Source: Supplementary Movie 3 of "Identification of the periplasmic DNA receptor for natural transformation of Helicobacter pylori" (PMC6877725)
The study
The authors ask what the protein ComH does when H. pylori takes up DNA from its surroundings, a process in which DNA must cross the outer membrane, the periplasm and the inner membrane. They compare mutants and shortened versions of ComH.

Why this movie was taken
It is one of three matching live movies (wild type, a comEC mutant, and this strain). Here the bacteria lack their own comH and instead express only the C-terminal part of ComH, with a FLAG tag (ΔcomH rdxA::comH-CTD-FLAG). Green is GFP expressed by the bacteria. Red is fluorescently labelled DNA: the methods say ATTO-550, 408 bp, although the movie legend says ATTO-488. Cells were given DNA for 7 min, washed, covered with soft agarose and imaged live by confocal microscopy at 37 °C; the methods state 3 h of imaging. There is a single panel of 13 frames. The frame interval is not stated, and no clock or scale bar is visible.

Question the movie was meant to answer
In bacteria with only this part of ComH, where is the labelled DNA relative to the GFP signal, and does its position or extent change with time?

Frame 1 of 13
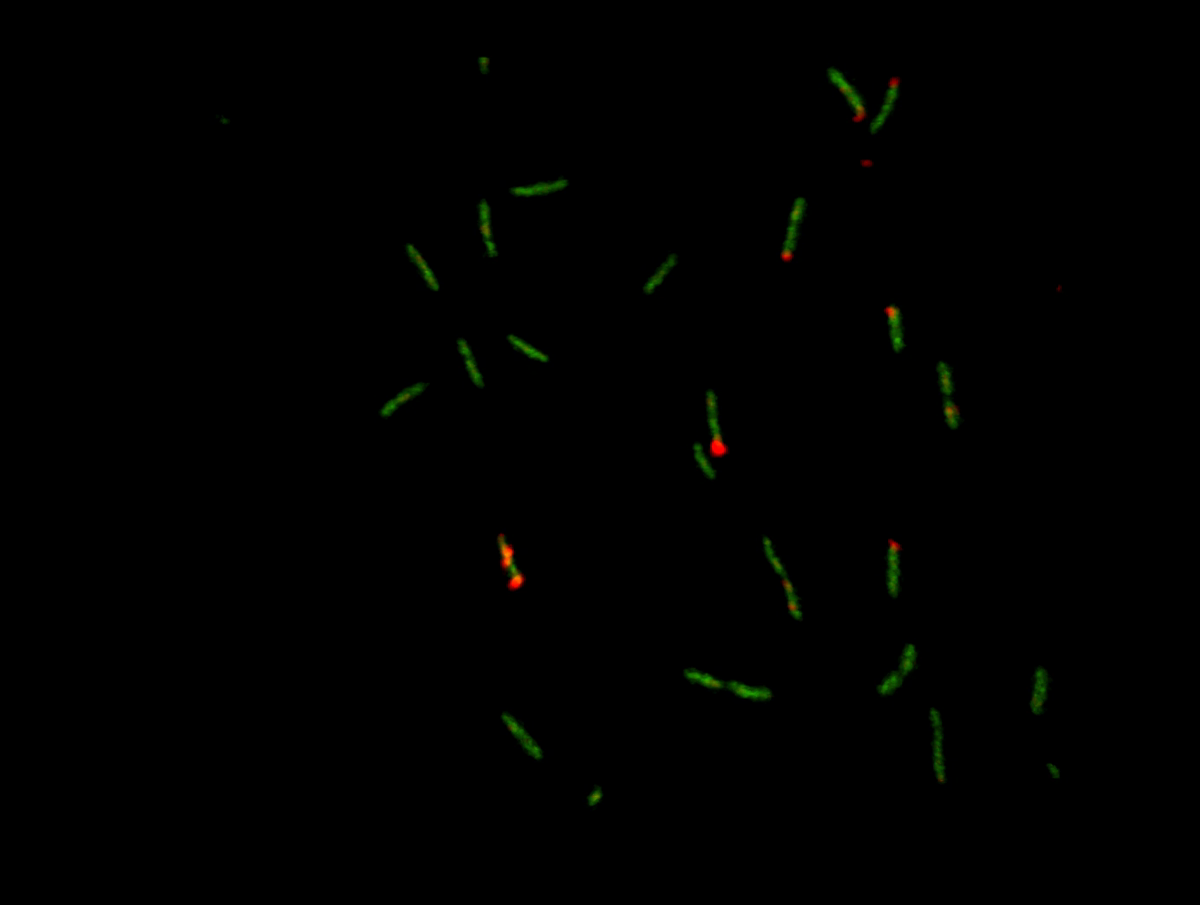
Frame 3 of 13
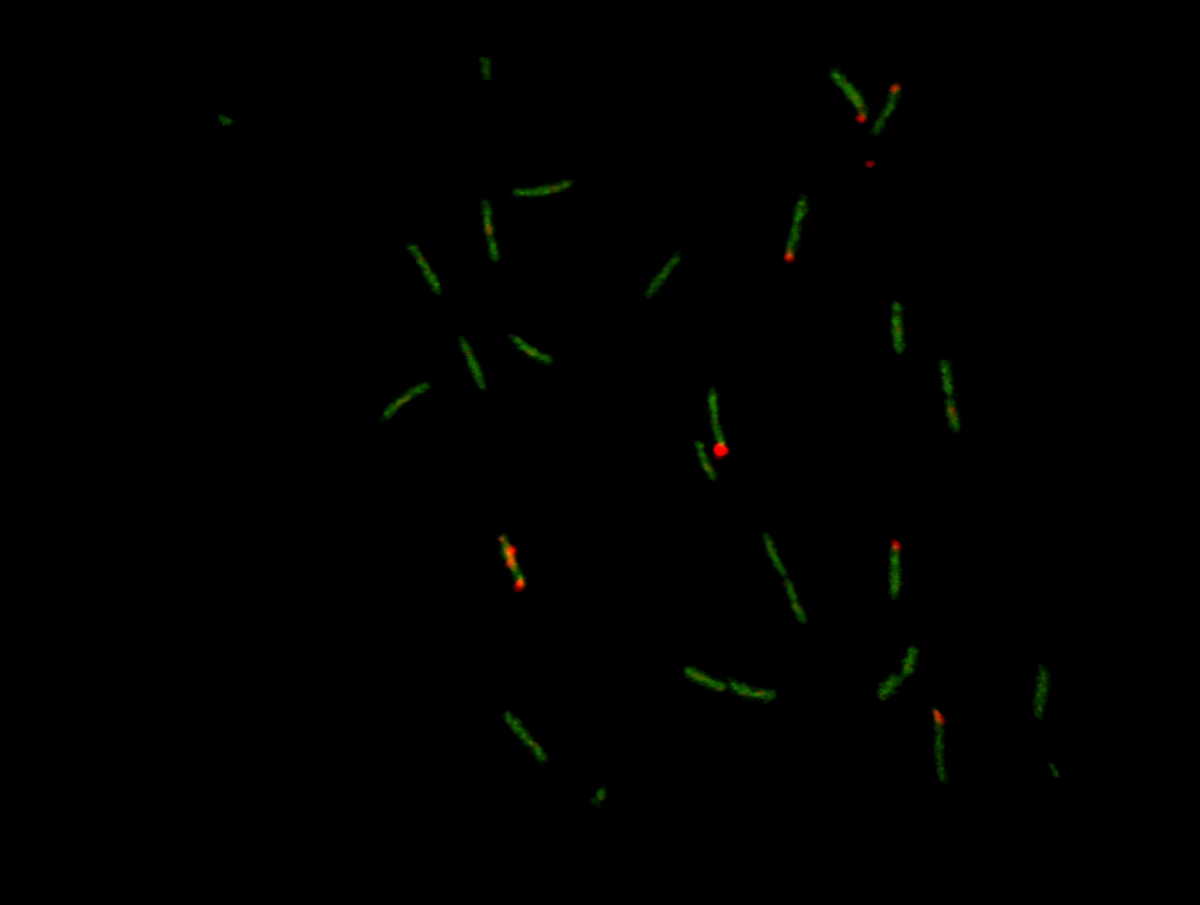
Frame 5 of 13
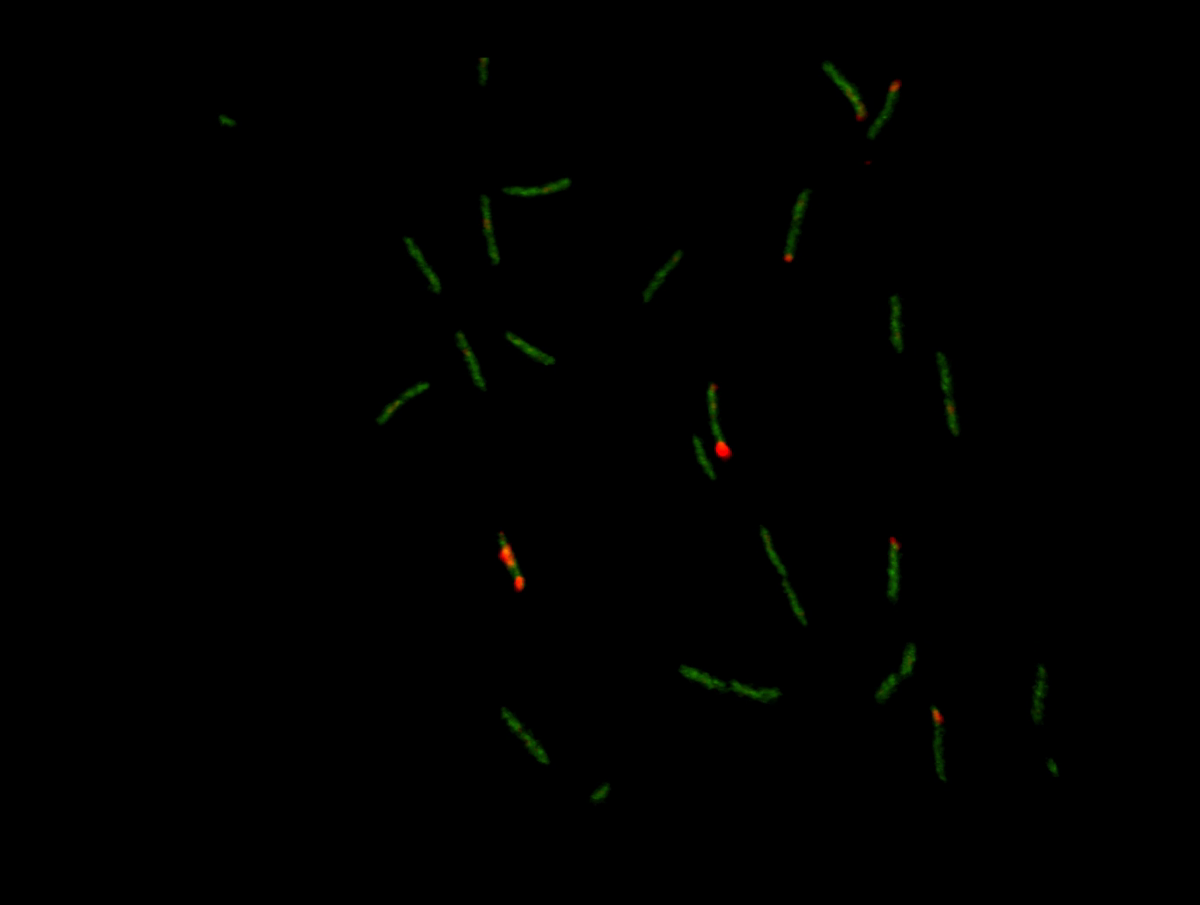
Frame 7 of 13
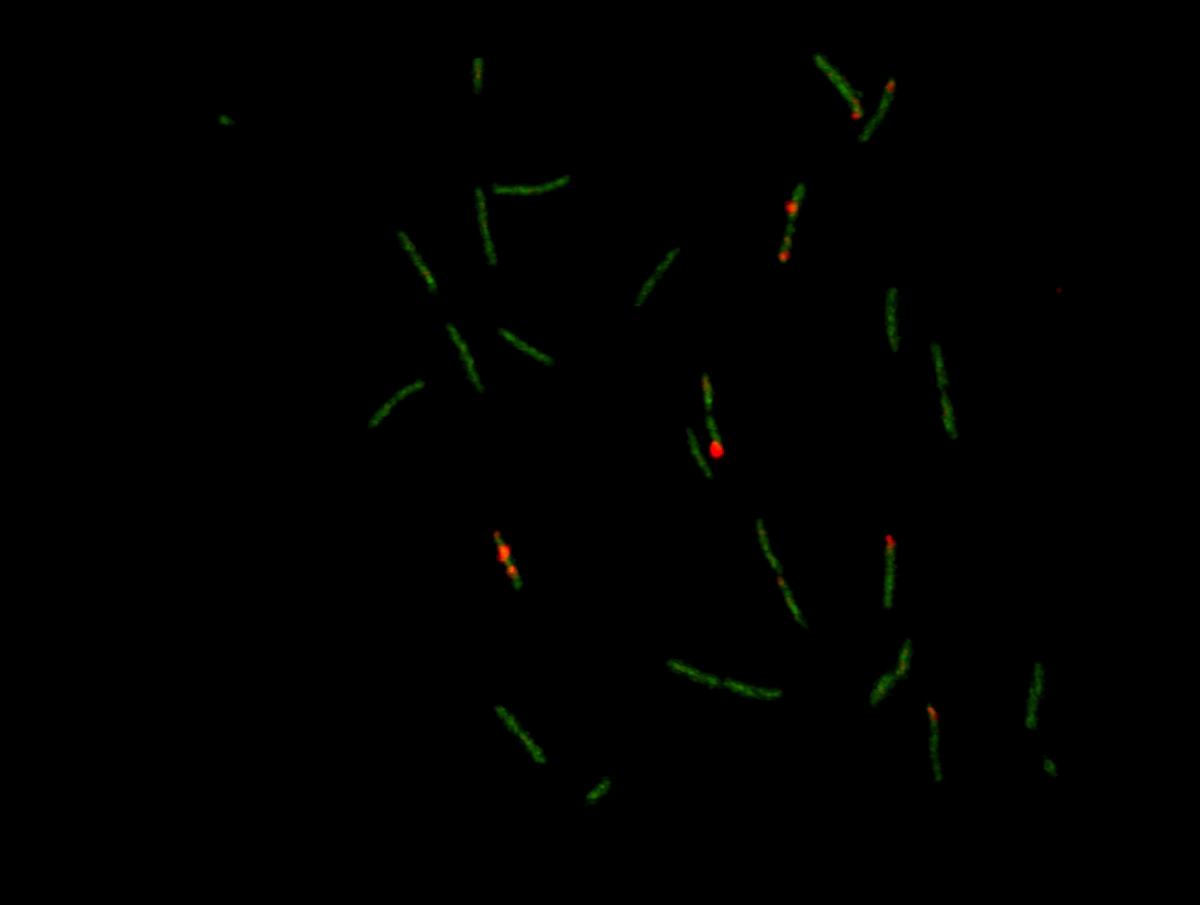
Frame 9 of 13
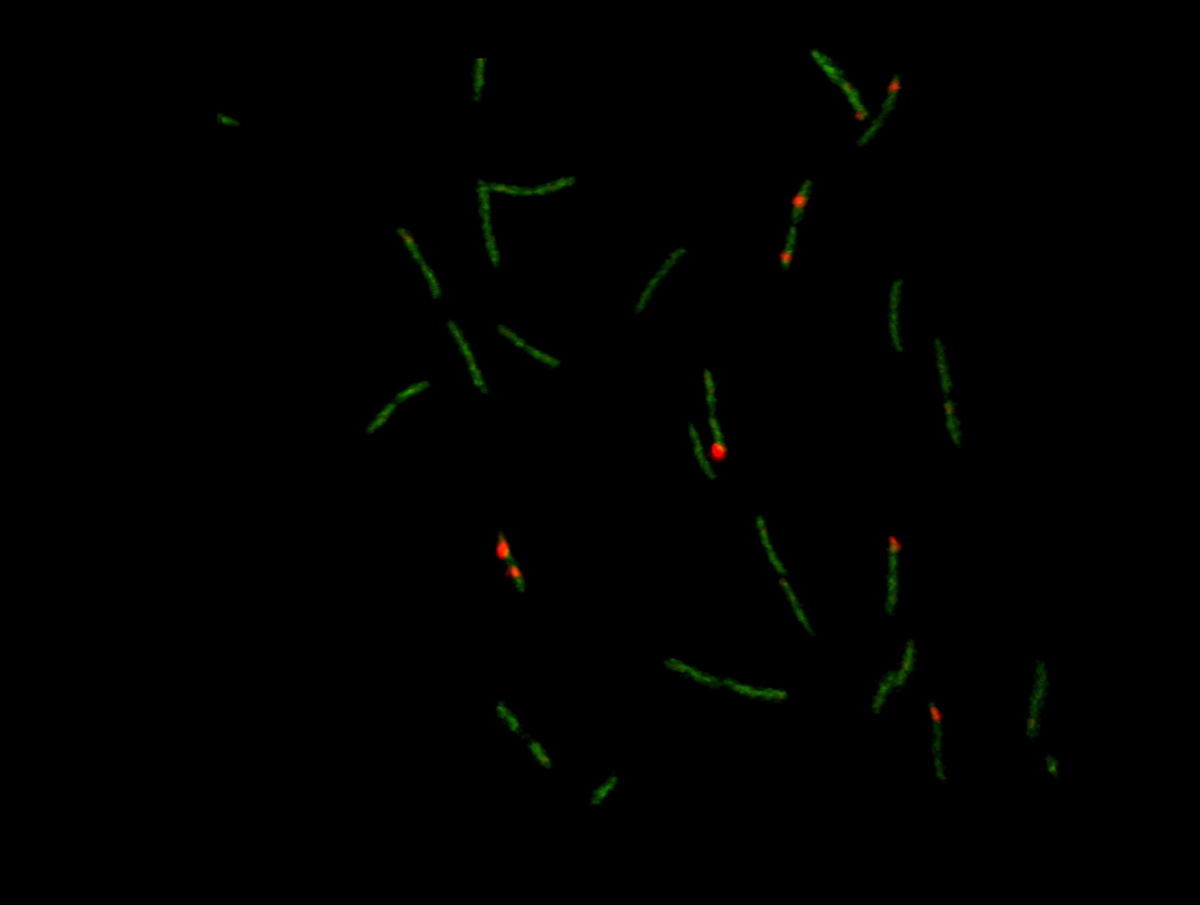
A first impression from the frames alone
DNA foci stay put in the field while loaded cells add length mainly away from them. Seen: comparing the contact sheets by eye, each focus ends within a few pixels of where it began, while the opposite pole moves away and accounts for most of the added length. Several DNA-poor rods (the curved rod near the centre, the long central pair) push both ends outward. The free DNA spot also keeps its place, so stage drift does not explain this. Inference: either the DNA itself is stuck to the support, which would place it outside the cell and weaken the periplasmic reading, or the DNA-bearing pole is held, perhaps by flagella or adhesins. The notes describe cells outgrowing foci but not this field-wide contrast between loaded and unloaded cells. The number of cells is small.

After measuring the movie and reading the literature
Some DNA spots stay put as cells grow past
In 7 of 12 tracked cases a labelled DNA spot on a growing bacterium kept its place while the cell end moved past it, but DNA-free cells grew just as lopsidedly, so the claimed contrast between DNA-loaded and DNA-free cells is not supported.

The proposed contrast between DNA-loaded and unloaded cells did not hold. Ten to eleven DNA-poor rods elongate as lopsidedly as five loaded ones: mean asymmetry 0.28 against 0.19, p=0.25. The sample could only have shown a large difference. Uneven elongation between glass and agarose is known in E. coli and P. aeruginosa, where it is attributed to polar adhesion; the cause here is untested.

The other half of the observation mostly holds. I asked whether each focus is best described as fixed in the field, fixed to the pole, or carried by a uniformly stretching cell. Counting two foci judged outside that test (WT3 and EC2), 7 of 12 are field-fixed: 5 of 7 in this strain, 2 of 3 in wild type and 0 of 2 in comEC. Four are clear in the model test (B, C, E1, WT2), with errors of 0.8-2.2 px against 5.7-14.1 for pole-fixed; D and H are weak. The large focus A is undecided, and E2, WT1, EC1 and EC2 follow their cells. The numbers are too small to compare strains.

The first reader's idea that the DNA-bearing pole is held is not needed and does not fit well. That pole is the slower one in 5 of 5 cells (5 of 6 with H), but it still moves 7-18 px, and in C and E ends about 20 px beyond the focus. The alternative, that some DNA lies outside the cell on its support, fits the stationary foci. It is not shown. Slip or anchoring within the periplasm would look the same at this resolution, a limit that the referee raised and the authors accepted. DNase is stated only for fixed samples in the Methods passages I read.

One consequence was tested. As tips pass the foci, GFP-DNA overlap rises without transport being required: in 6 of 6 polar foci of this movie, and field-wide from 0.65 to 0.85. In wild type, field-wide overlap stayed flat (0.58 to 0.60). Overgrowth therefore does not account for the wild-type rise in Supplementary Fig 8, and I make no claim against that result.

The paper plots volume only, not positions or growth, in the text, figures and supplements I read. I found no report of cells overtaking H. pylori DNA foci, but reference 31 is unchecked. What remains is a modest, partly new observation: some DNA foci do not travel with the growing tip. DNase after washing, with beads and pole tracking, would tell outside from periplasm.

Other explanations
1. Stationary foci are periplasmic but slip inward or are anchored to slow lateral envelope (about 33%). For: import data in Fig 5; EC1 behaves as a wall mark. Against: needs slip that cancels pole motion within 1-2 px in C, E1 and WT2. Not excluded: no label separates periplasm from outside.
2. DNA-bearing pole held by flagella or adhesins (about 12%). For: focus pole slower in 5/5 (5/6 with H). Against: those poles still moved 7-18 px, WT2's 24.5 px, while the foci did not; no contrast with unloaded cells. Weak holding is possible; no flagellar label exists.
3. Drift or registration error (about 3%). Against: free spots stable in the main and wild-type movies; cell-carried foci are detected by the same code.
4. Fading or display threshold moves the apparent GFP end (about 2%). Against: ends agree at two relative thresholds; overlap rises at two more.

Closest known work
Nearest: PMC5856753 (passages opened). Isolated E. coli and P. aeruginosa between glass and agarose shift their centre as they elongate because adhesion is polar. Same: lopsided elongation. Left as new: the same behaviour in H. pylori, and DNA foci that stay as the tip passes; old poles and adhesion untested here.
PMC7012605 (passages opened): H. pylori wall growth enhanced at sidewall curvature extremes; no DNA tracking seen.
PMC4864210, PMC10046745, PMC13395361, passages opened: counts, amounts or stills of DNA foci in H. pylori or C. jejuni; no motion relative to growth found there.
PMC3999279 (abstract only): gonococcal DNA relocates to the septum; differs.
The paper's reference 31, the original live method, was not found by search and stays unchecked.

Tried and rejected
Came out against: loaded cells more lopsided than unloaded; all foci field-fixed (5 of 12 not); overlap growth as an explanation of the wild-type volume curve (flat). Rejected: drift; a fully held pole. Cannot be run: DNase, fixed beads, flagellar label, old-pole identity. Tracing limits: crowded wild type not segmentable; B's first path ran into its neighbour, shortened; WT1 after frame 7 and EC1 after frame 5 jumped to neighbours, so WT1 was cut and EC1 re-run on a shorter path to frame 11, where the path end may cap its pole. A's focus is saturated. F (many foci), G (lost early), I (last frame only), J and K (dim) were not model-tested. Twelve foci were chosen by eye, not at random; other wild-type red objects were tracked without poles, and a few showed 10-16 px shifts that may be tracker jumps.

